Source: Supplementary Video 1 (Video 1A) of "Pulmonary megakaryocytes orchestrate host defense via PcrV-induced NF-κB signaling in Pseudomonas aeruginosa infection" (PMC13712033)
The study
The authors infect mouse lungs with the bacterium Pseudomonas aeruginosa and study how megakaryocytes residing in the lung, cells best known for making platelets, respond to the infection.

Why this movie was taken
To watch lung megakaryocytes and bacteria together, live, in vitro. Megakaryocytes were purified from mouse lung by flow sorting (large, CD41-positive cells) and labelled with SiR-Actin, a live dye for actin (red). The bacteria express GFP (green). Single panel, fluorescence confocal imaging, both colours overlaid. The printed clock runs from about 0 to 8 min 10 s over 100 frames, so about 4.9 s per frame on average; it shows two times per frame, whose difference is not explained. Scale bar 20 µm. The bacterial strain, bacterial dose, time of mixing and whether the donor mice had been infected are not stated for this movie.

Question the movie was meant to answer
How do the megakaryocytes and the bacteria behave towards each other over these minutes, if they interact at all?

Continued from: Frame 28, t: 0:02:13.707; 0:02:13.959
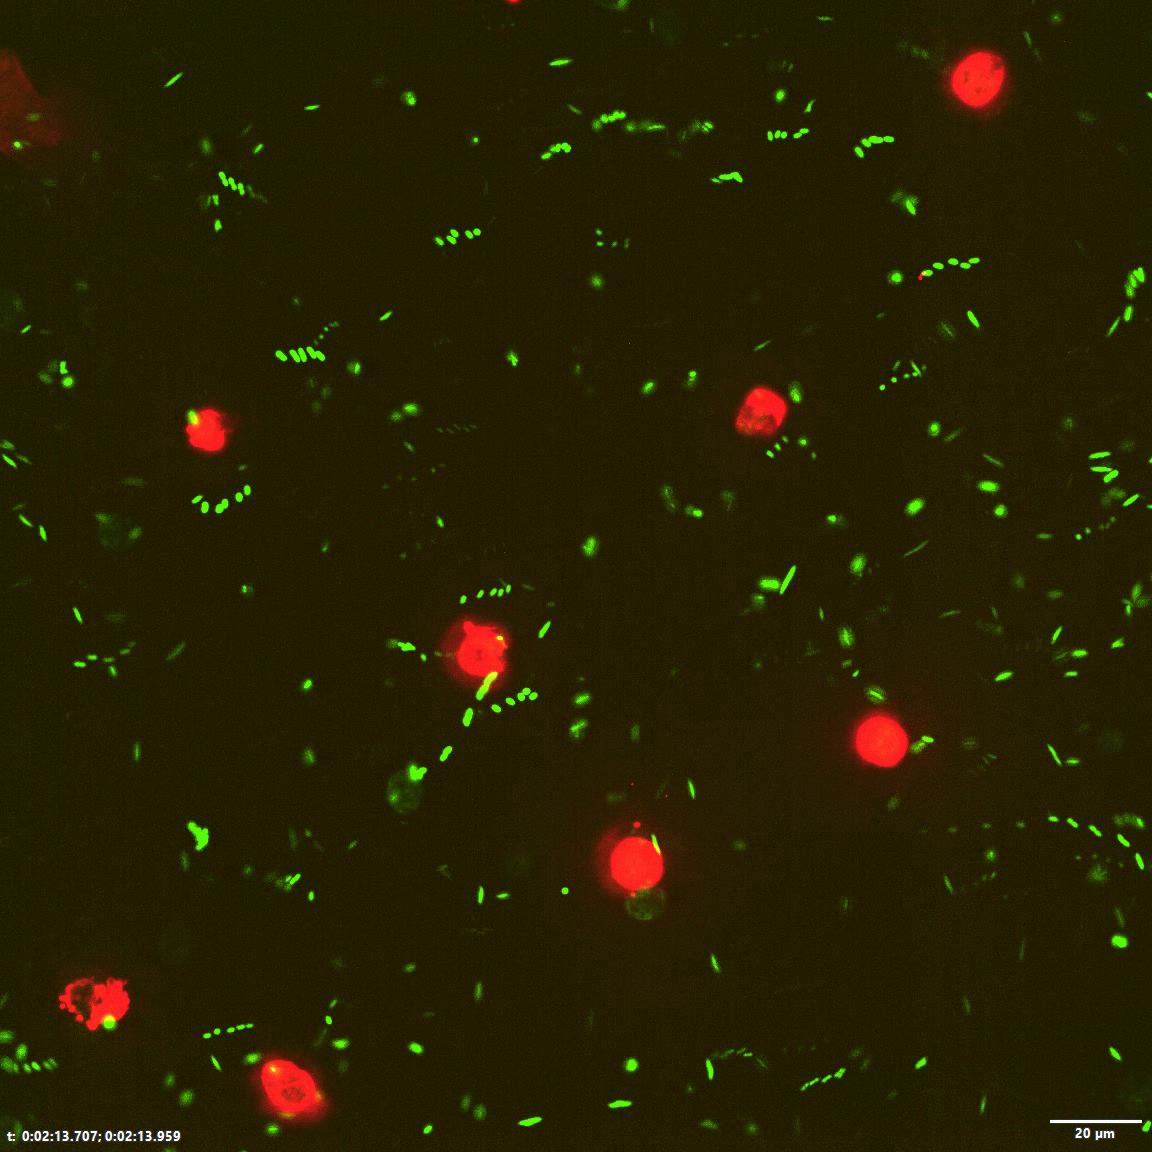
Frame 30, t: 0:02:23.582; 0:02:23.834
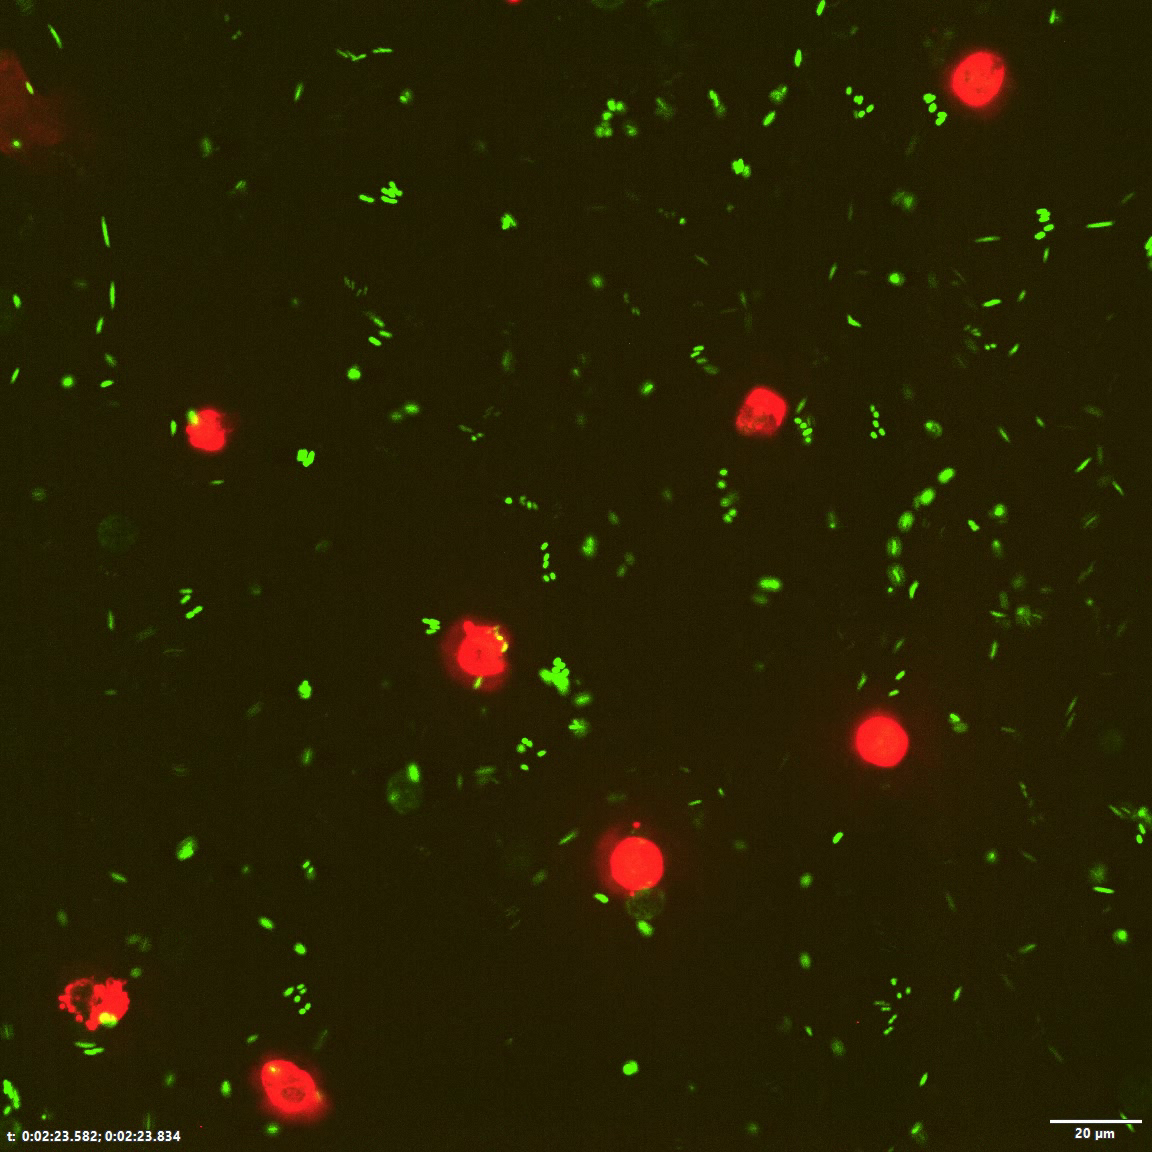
The medium's drift is turning and, in places, slowing, which changes where loose bacteria meet the megakaryocytes. Strings that ran mostly sideways are steeper or bunched by 144 s, and several rods advance only 4-9 µm in the last 5 s, although others keep their pace. Because the cells stay fixed, liquid flow fits better than stage movement. Wider-spaced curved tracks at the right still fit active swimmers.

The central megakaryocyte's notch now shows several GFP spots where there was one. Rods may be gathering beside the resident bacterium, or it may have moved between images; one frame cannot show capture. A spot over the cell body at 139 s was gone by 144 s, while the bright group at its lower right moved off with the drift. The rightmost lower cell has released its visitors.

The left cell's bacterium (about 130 s) and the ragged cell's GFP (about 35 s) withstand this turn, further supporting adhesion. The latter overlaps actin more, but SiR-Actin shows no clear cup, so entry remains unproven.

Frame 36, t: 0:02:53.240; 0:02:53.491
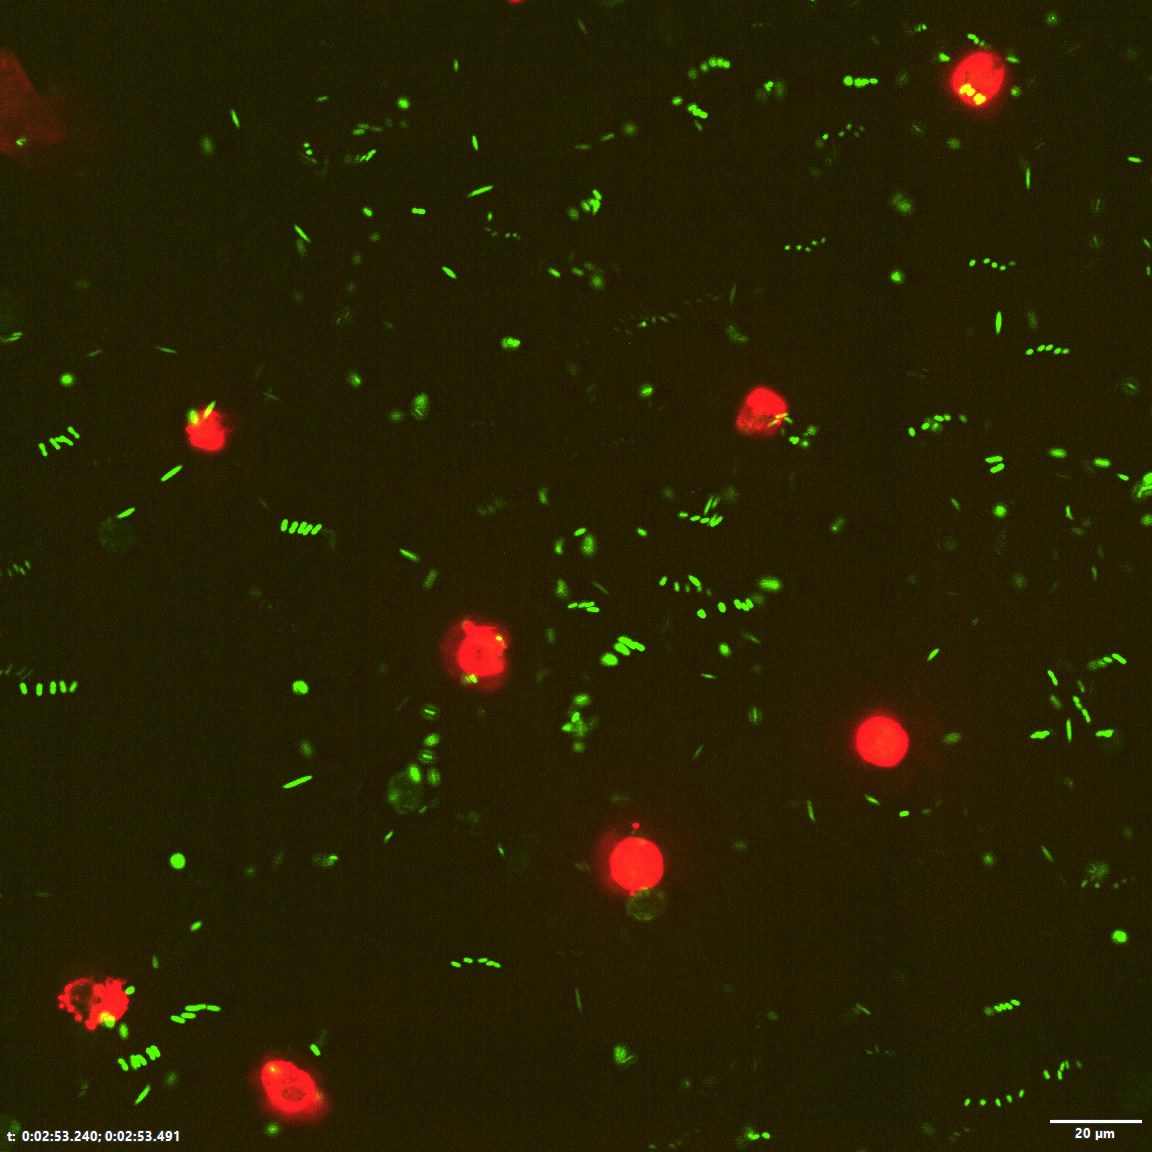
The drift has swung back to mostly sideways, carrying bacteria into the megakaryocytes from a new side. By 168-173 s rods form level strings across the field, and one string between the left and central cells advanced about 10 µm to the right in 5 s.

The upper-right cell gains GFP over its lower left at 168 s, and several spots lie there by 173 s. Rods may be attaching or passing above or below the cell, so 5 s cannot show capture. On the central cell's lower edge, GFP shifts about 5 µm in 10 s, as a loosely held rod swept by flow would.

My suggestion that rods were gathering in that cell's notch now looks wrong: within 5-10 s only about one spot remained. That resident, the left cell's bacterium (about 160 s) and the ragged cell's GFP (about 65 s) have endured both flow directions, so firm adhesion or earlier uptake fits best. SiR-Actin still shows no clear cup.

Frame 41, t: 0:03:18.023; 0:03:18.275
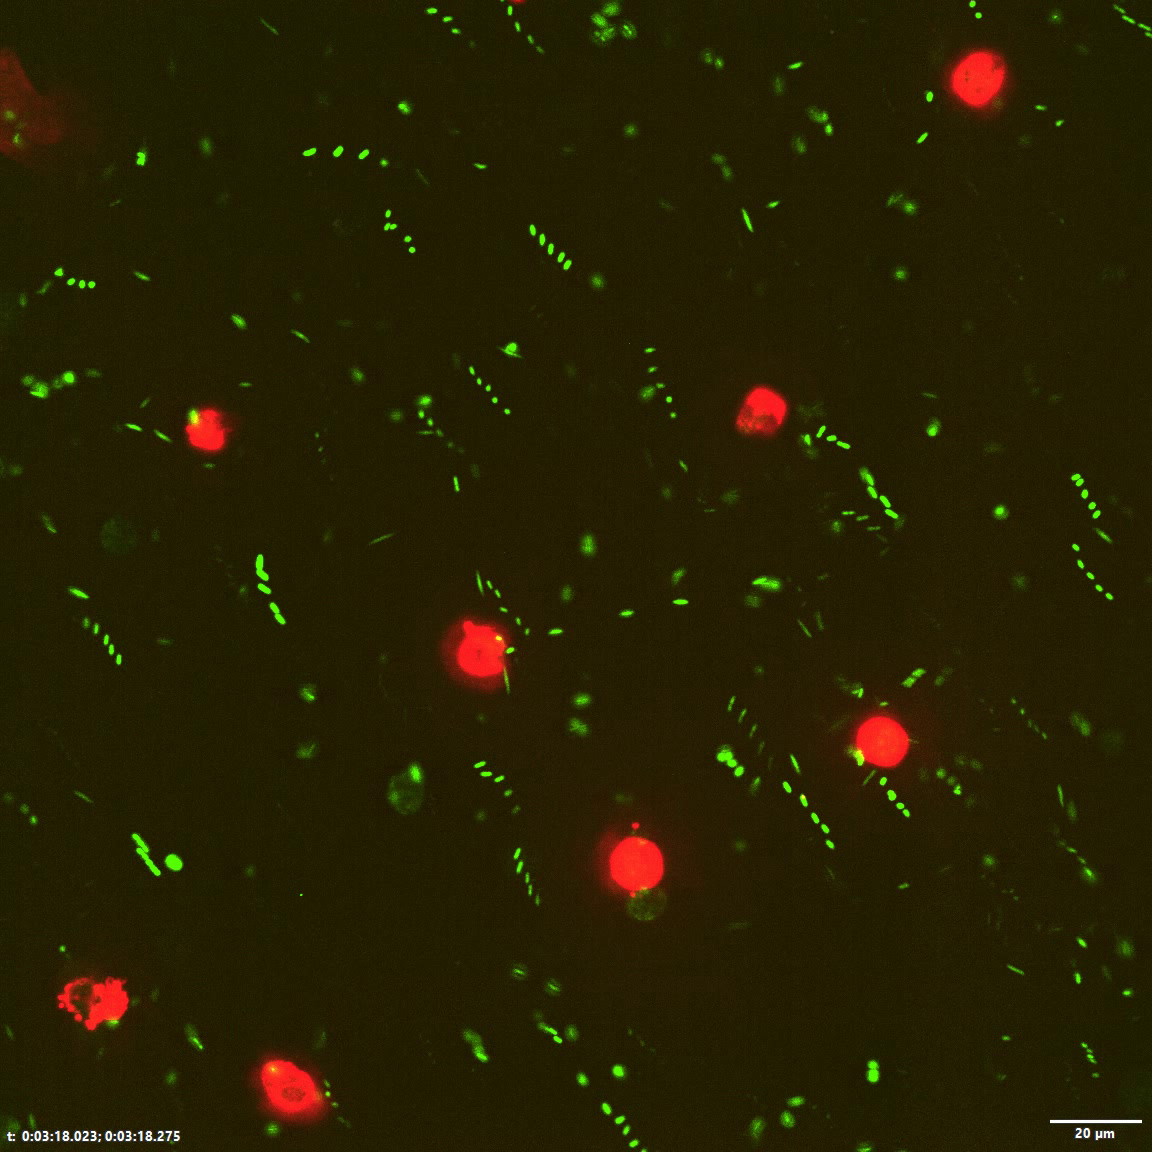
A faster flow has swept through the dish and cleared most of the loosely held bacteria. By 183 s rods blur into near-vertical streaks as free rods move at about 5 µm/s. At 188 s the strings are spaced about 9 µm per step, against about 2.5 µm once the flow slows and slants by 198 s. Shared direction favours liquid movement over swimming, and the megakaryocytes hold their places.

The upper-right cell's group thinned at 178 s and was gone by 183 s, so it was temporary; the central cell's lower-edge rod also left by 183 s. The left cell's bacterium (about 185 s) and the central notch spot survive, so these are the firmest attachments, or are already inside. The ragged cell's GFP outlasts the surge too: it is still bright at 183 s, about 1.5 µm nearer the edge, then shrinks to half its area by 198 s. The flow may be tilting or loosening a bacterium that stays attached, or the rod may be leaving the focal plane.

On the rightmost lower cell, GFP touched the left side at 188 s, lined the lower left at 193 s, and a bright spot remains at 198 s. As the flow slowed, a passing rod may have stuck there. SiR-Actin shows no clear cup, so capture is unproven.

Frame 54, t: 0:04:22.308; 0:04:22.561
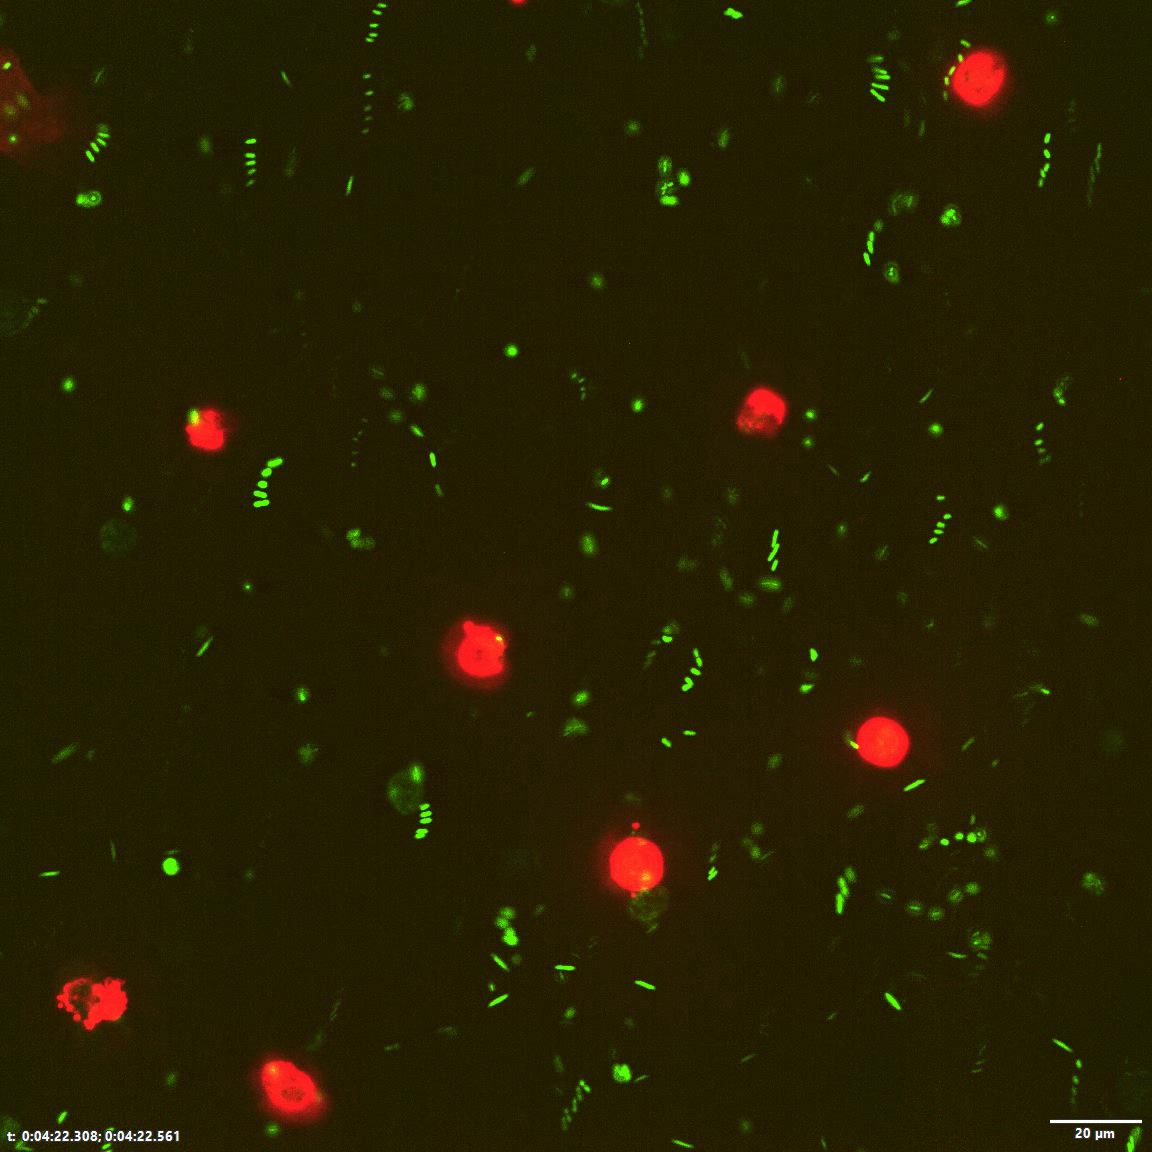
The rimmed megakaryocyte below centre has gained a new contact while drift keeps sorting bacteria on the other cells. At 247 s soft GFP appears within its lower-right outline, about 4 µm from its centre, and it is still there at 262 s. The blur fits a bacterium out of focus, either above or below the cell or inside it, so entry is not shown.

The ragged cell's contact, in contrast, has ended. Its GFP brightened again at 203 s, 1-2 µm further inside the border, with a faint patch left outside, and held until 243 s; only a thin rod remained at 247 s and nothing at 252 s. With some 140 s on this border, a bacterium or a succession of them was held through the fast flow and then lost, unless it moved out of view.

The drift swings from slanting to nearly sideways by about 228-238 s, then to steep by 262 s. The left cell's bacterium has now held for nearly 250 s, and the central notch spot survives too. The rightmost lower cell lost its lower-left spot by 208 s, so no stable capture occurred there; GFP overlapped its top at 252 s and lies at its left edge at 262 s, either one rod swept around or a successor. SiR-Actin shows no clear cup or spreading.

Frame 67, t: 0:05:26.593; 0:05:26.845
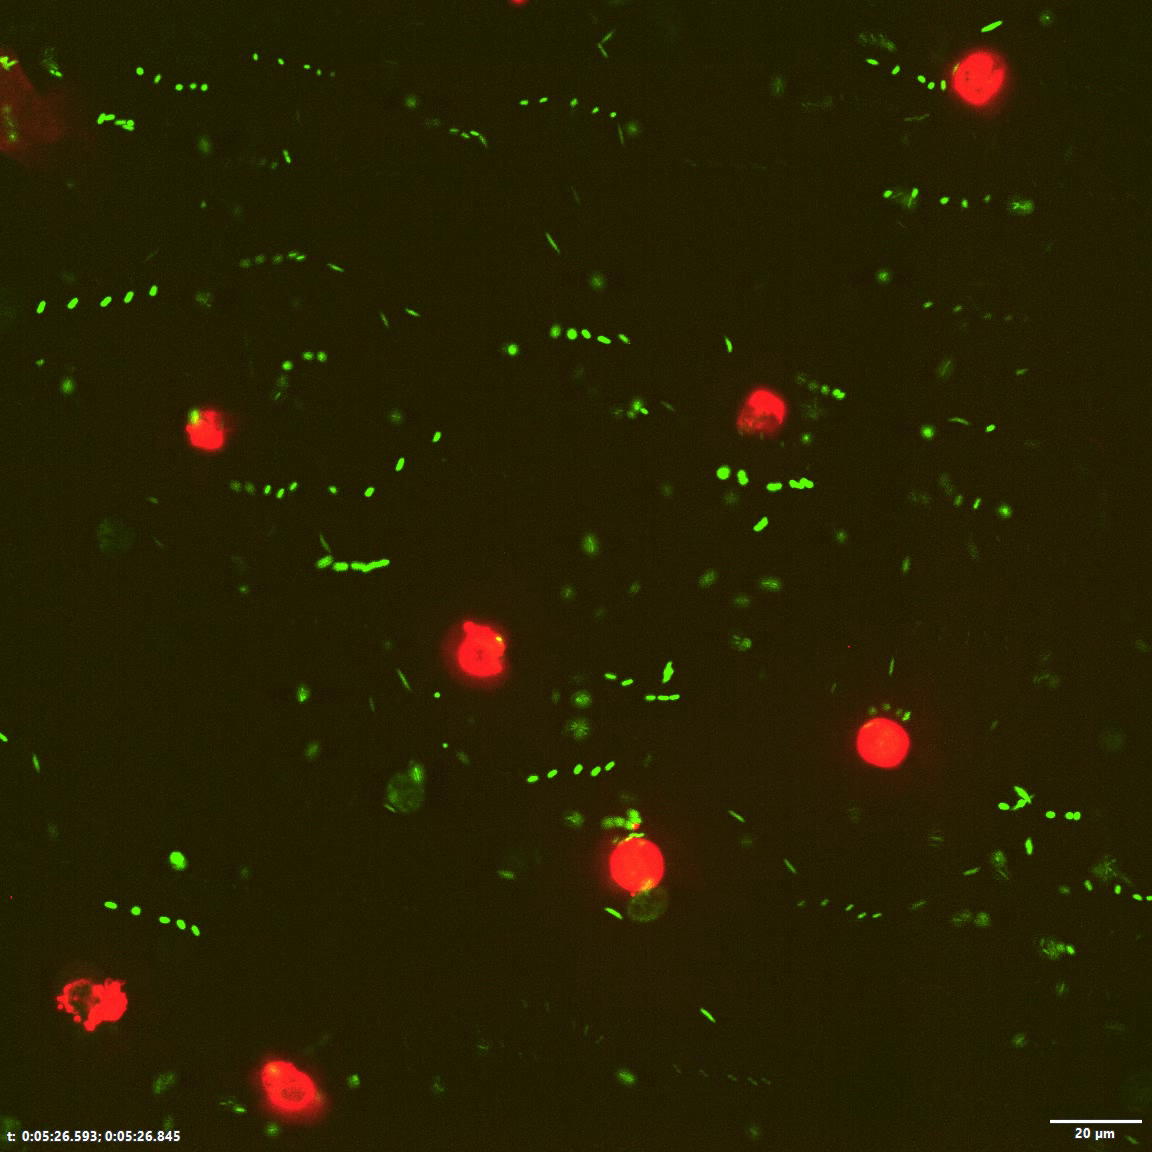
The rimmed megakaryocyte below centre keeps its new bacterium while visitors to the other cells come and go. Its soft GFP, present since 247 s, slid about 3 µm outward between roughly 280 and 300 s, stretching as it went, and now lies at the lower edge against the actin-poor round body. Such slow travel fits a live, loosely fixed or crawling rod better than a free swimmer, but it could be outside the cell. Rods at its upper left at 317 s have become a cluster by 326 s around a small actin-positive fragment near its top; these may be sticking or just passing.

The drift runs leftward and oblique at 272 s, weakens and turns, and is nearly sideways to the right by 317-326 s, bringing rods in from each side. On the central cell, rods flank both sides at 297 s and lie along the lower edge at 317 s, yet all are gone by 326 s. The rightmost lower cell has lost its left-edge rod.

The left cell's bacterium has held for about 310 s, and the notch spot persists. However, the actin-poor round body keeps GFP too, and stationary bacteria away from the cells have about doubled since the start, so persistence alone does not show active megakaryocyte capture. SiR-Actin shows no clear cup or spreading.

